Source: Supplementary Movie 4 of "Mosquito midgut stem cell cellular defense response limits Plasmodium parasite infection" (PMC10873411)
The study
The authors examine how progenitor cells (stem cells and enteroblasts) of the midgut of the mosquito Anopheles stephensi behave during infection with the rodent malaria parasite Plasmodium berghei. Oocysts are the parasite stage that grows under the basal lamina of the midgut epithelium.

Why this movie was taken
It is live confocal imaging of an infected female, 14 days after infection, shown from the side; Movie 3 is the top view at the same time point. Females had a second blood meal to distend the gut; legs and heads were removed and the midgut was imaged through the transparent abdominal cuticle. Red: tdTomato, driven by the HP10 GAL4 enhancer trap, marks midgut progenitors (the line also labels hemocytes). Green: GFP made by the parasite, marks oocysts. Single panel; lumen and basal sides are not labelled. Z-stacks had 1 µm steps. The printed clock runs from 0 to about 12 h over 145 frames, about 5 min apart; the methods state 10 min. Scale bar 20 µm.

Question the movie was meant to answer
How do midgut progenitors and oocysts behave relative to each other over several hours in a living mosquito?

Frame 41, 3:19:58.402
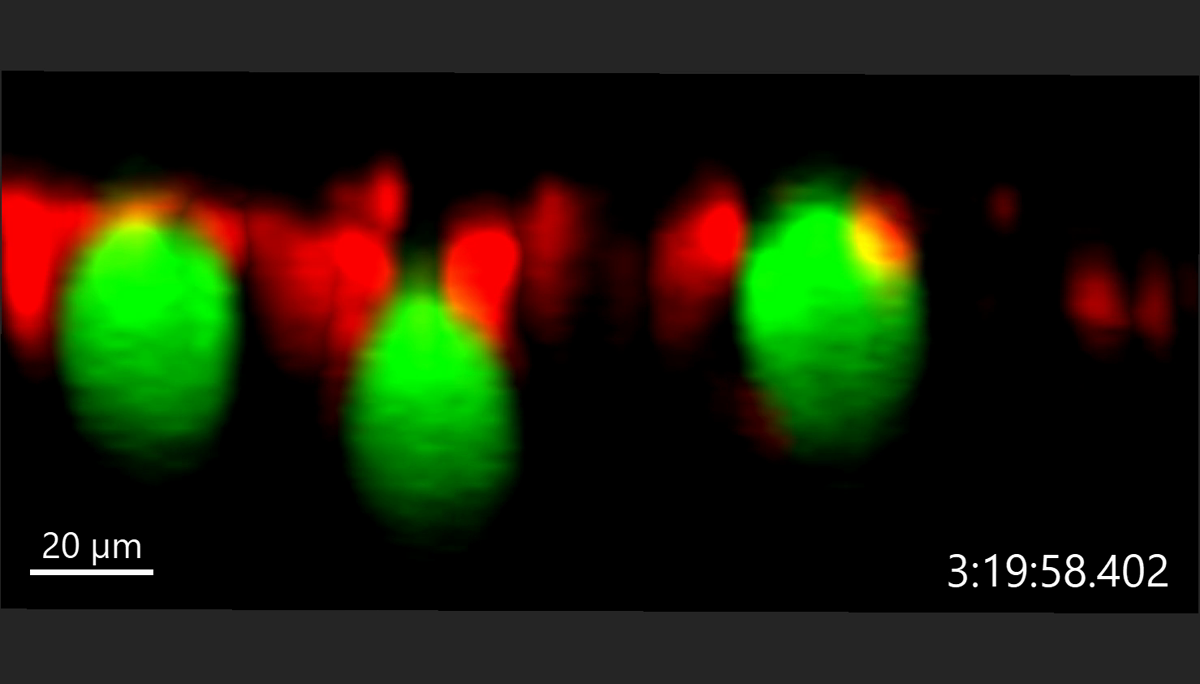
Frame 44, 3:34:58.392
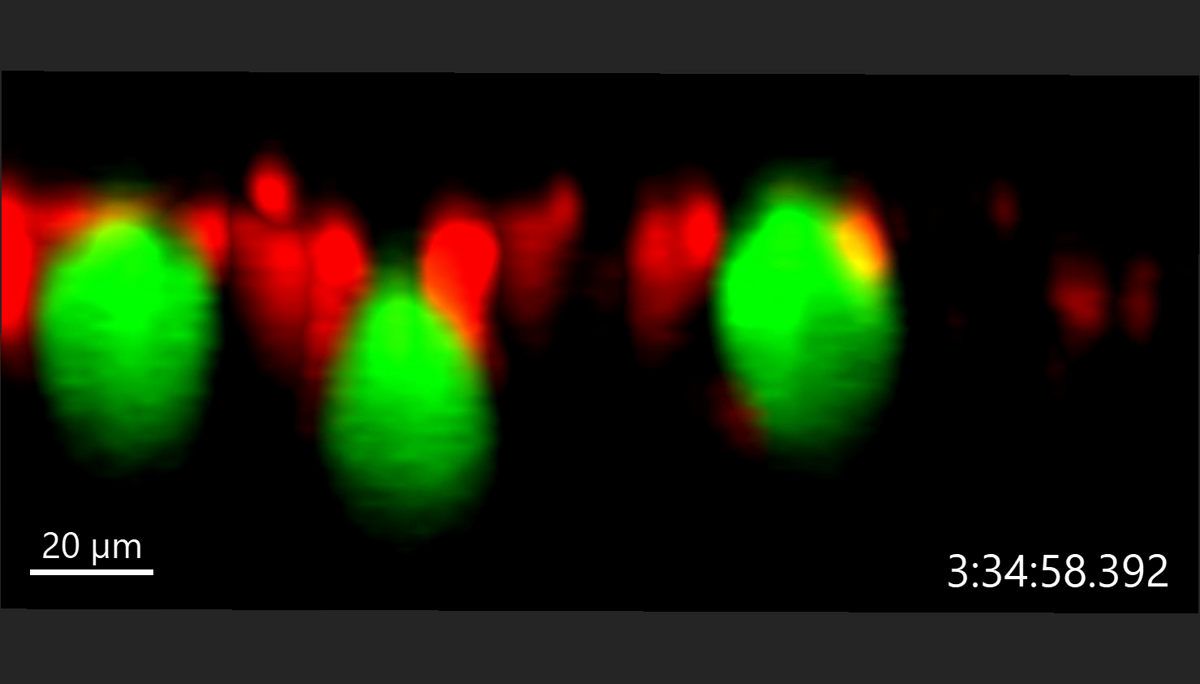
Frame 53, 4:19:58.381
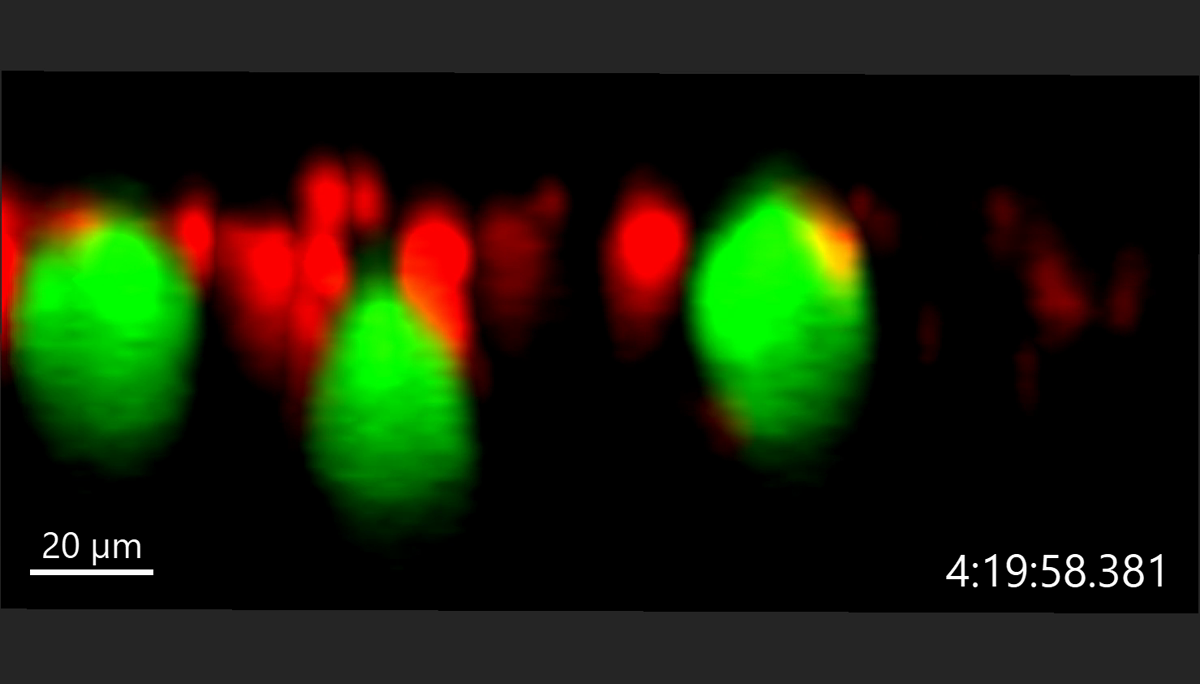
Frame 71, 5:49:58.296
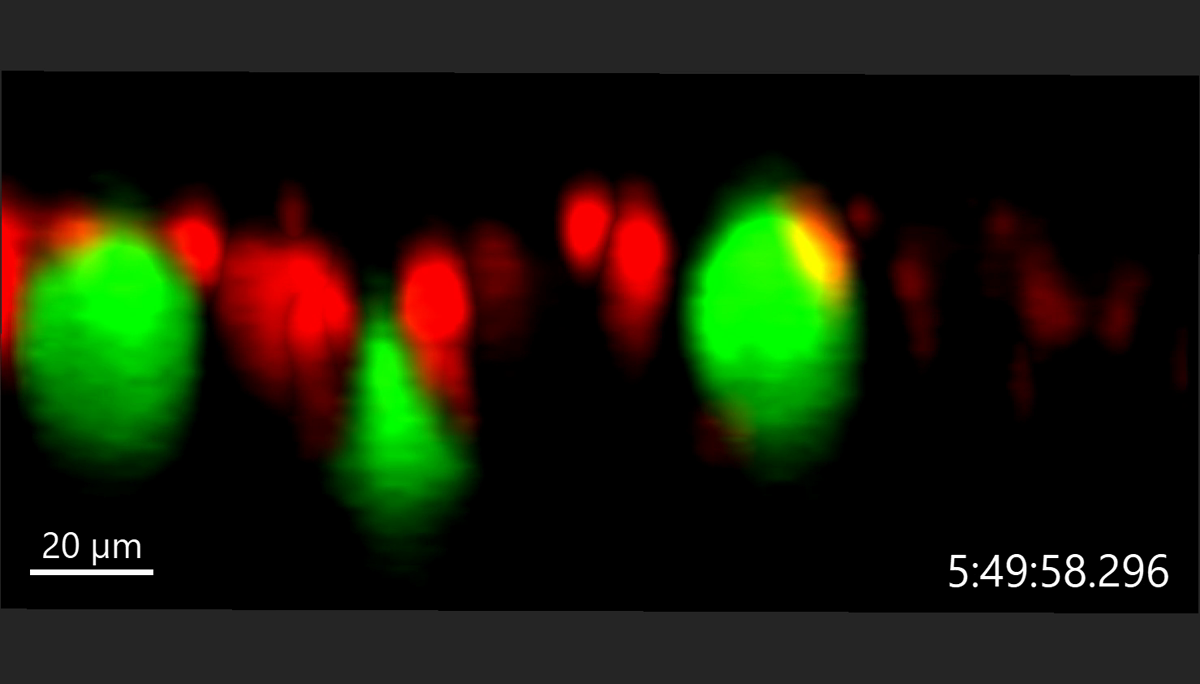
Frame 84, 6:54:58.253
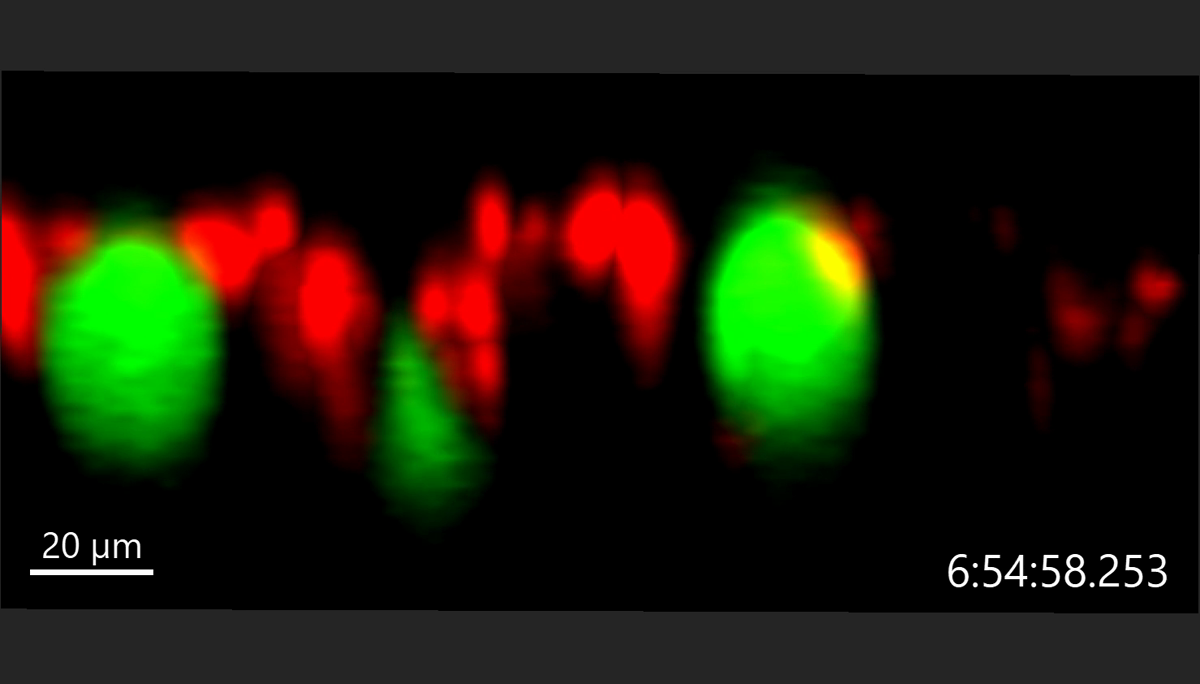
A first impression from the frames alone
An abrupt neck and selective GFP loss, with a step, a pause and then fading. Seen: within about 20 clock minutes the basal half narrows into a neck, the tip recedes and GFP falls, while the other oocysts keep their shape. The signal then pauses before steady fading. The inner end stays broad, so the change is directional, starting at the end among progenitors. Inference: a local breach or squeeze followed by slow leakage or degradation fits a step followed by decay. Whether progenitors drive it or follow it is unresolved, and the notes also flag this event.

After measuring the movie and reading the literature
Three malaria cysts lose volume abruptly in mosquitoes
In films of living mosquitoes, all three malaria cysts seen to fail (two preparations) lost part of their bright body abruptly, within minutes to tens of minutes, and in two of the three no labelled gut progenitor was seen advancing into the lost region in the flat projection, so what triggers the collapse is still untested.

A malaria oocyst is a walled parasite body beneath the gut's basal lamina. The authors argue that midgut progenitors press on it until it breaks. The first reader saw the middle oocyst of Movie 4 form a sudden neck, lose GFP, pause and fade.

What is untested comes first. There is no capsule or viability marker, no perturbation and only rendered projections, so breach and its cause are inferred, and I could not run a further test.

The observation is real. Between frames 57 and 61 (20 clock minutes) integrated GFP falls 36% and area 24%. The basal half narrows strongly while the luminal end keeps its width (orientation from Fig. 4B). A volume proxy halves while both neighbours stay within a few percent. GFP then holds for about half an hour before fading. The top view falls at the same frames with only 8% loss of outline, so this is not rotation.

Abrupt onset occurs in 3 of 3 failing oocysts, from two preparations. The conical neck and the clear pause occur in only one. In Movie 4 two labelled cells enter the flanks as green leaves, within one or two frames and with no clear lead. In Movie 1 a sector empties in one frame while the projected edge of the touching labelled cell stays put. In Movie 2 a second oocyst, unmentioned in the text I read, loses 32% and retreats on a flank with near-background red.

Several measurements count against a simple story. Movie 2's second oocyst bears a small labelled object at its basal corner throughout, so contact is present. Movie 1's notch already overlaps the labelled cell, leaving motion in depth untested. Slow dimming and recovery preceded failure in two oocysts, and the Movie 4 oocyst had a one-frame 17% GFP drop at frame 30 that it outlasted. The left neighbour fades slowly without a neck.

My reading, inferred, is sudden breach and partial collapse. Steady squeezing as the immediate trigger is not shown, but earlier weakening by progenitors is compatible, and the paper suggests a local damaging factor. The reader's refuting case, failure without contact, is not met. Preparation-induced rupture stays open, since late capsules weaken.

The paper reports pressing, deformation and release toward the lumen. Rapid bursting is known in isolated guts. What remains new is the step, the pause and the second oocyst: small, and resting on three oocysts.

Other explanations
1. Progenitor squeeze directly drives the step (authors' view), about 20%. For: two labelled cells flank the neck and advance with it, 1 of 3 oocysts. Against: no clear red lead there; no projected advance in the other 2. Prior weakening by progenitors, chemical or mechanical, fits both this and the best reading.
2. Rupture caused by the preparation (coverslip, distended gut, light dose), about 15%, not excludable. PMC10721906 discusses weakened late capsules and coverslip pressure. Against: neighbours survive in the same field.
3. Normal sporozoite egress, about 5%. Bursting and budding are known. Against: no discrete green bodies leaving were seen, though 5 min projections could miss them; residual GFP fades in place for hours.
4. Reorientation, drift, focus or slab clipping, under 5% for Movie 4: the top view also loses bright signal while its outline shrinks only 8% (39,482 to 36,427) and neighbours hold still. For Movie 2's second oocyst there is no top view, so this is less firmly excluded.
5. Hemocyte-like motile cell as trigger, about 3%. Apex red 46/137/196/148/60 at frames 56-60: 1 coincidence. Against: apex signal above threshold at 49 and 52-54 without loss; the authors say patrolling hemocytes do not contact oocysts.

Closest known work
PMC10873411 (opened; source, nearest): same event as pressing, deformation and release toward lumen. Left as new: the abrupt step and pause, the frame-level order of red and green, and the Movie 2 second oocyst.
PMC5262382 (opened passages): P. berghei oocysts in isolated midguts burst rapidly or bud sporozoites. Same: abrupt oocyst failure. Differs: egress, 30 s frames, isolated gut, no progenitors.
PMC10721906 (opened passages): capsule flexible, locally thinning, weakening and collapsing from about day 8 on. Same: local breach. Differs: dissected guts, capsule label, no host-cell dynamics.
PMC5540282 (not opened; abstract only): hemocyte-dependent late-phase limitation of oocyst survival.

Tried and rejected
Reorientation, drift and splice in Movie 4: rejected. Whole-field dimming: rejected. Green plume outside the oocyst: ring about 7-8.5 to 9-10, too close to halo blur, and the measure has no positive control; release to the lumen not demonstrated. Red-before-green order: unresolved at one frame. Hemocyte trigger: one coincidence. GFP flash before collapse: Movies 1 and 2 target brightens at frame 76, but the Movie 2 neighbour also shifts in depth then, so not claimed. 'Held their shape before failing', in my first draft, was too wide and is withdrawn. A first script failed on import.

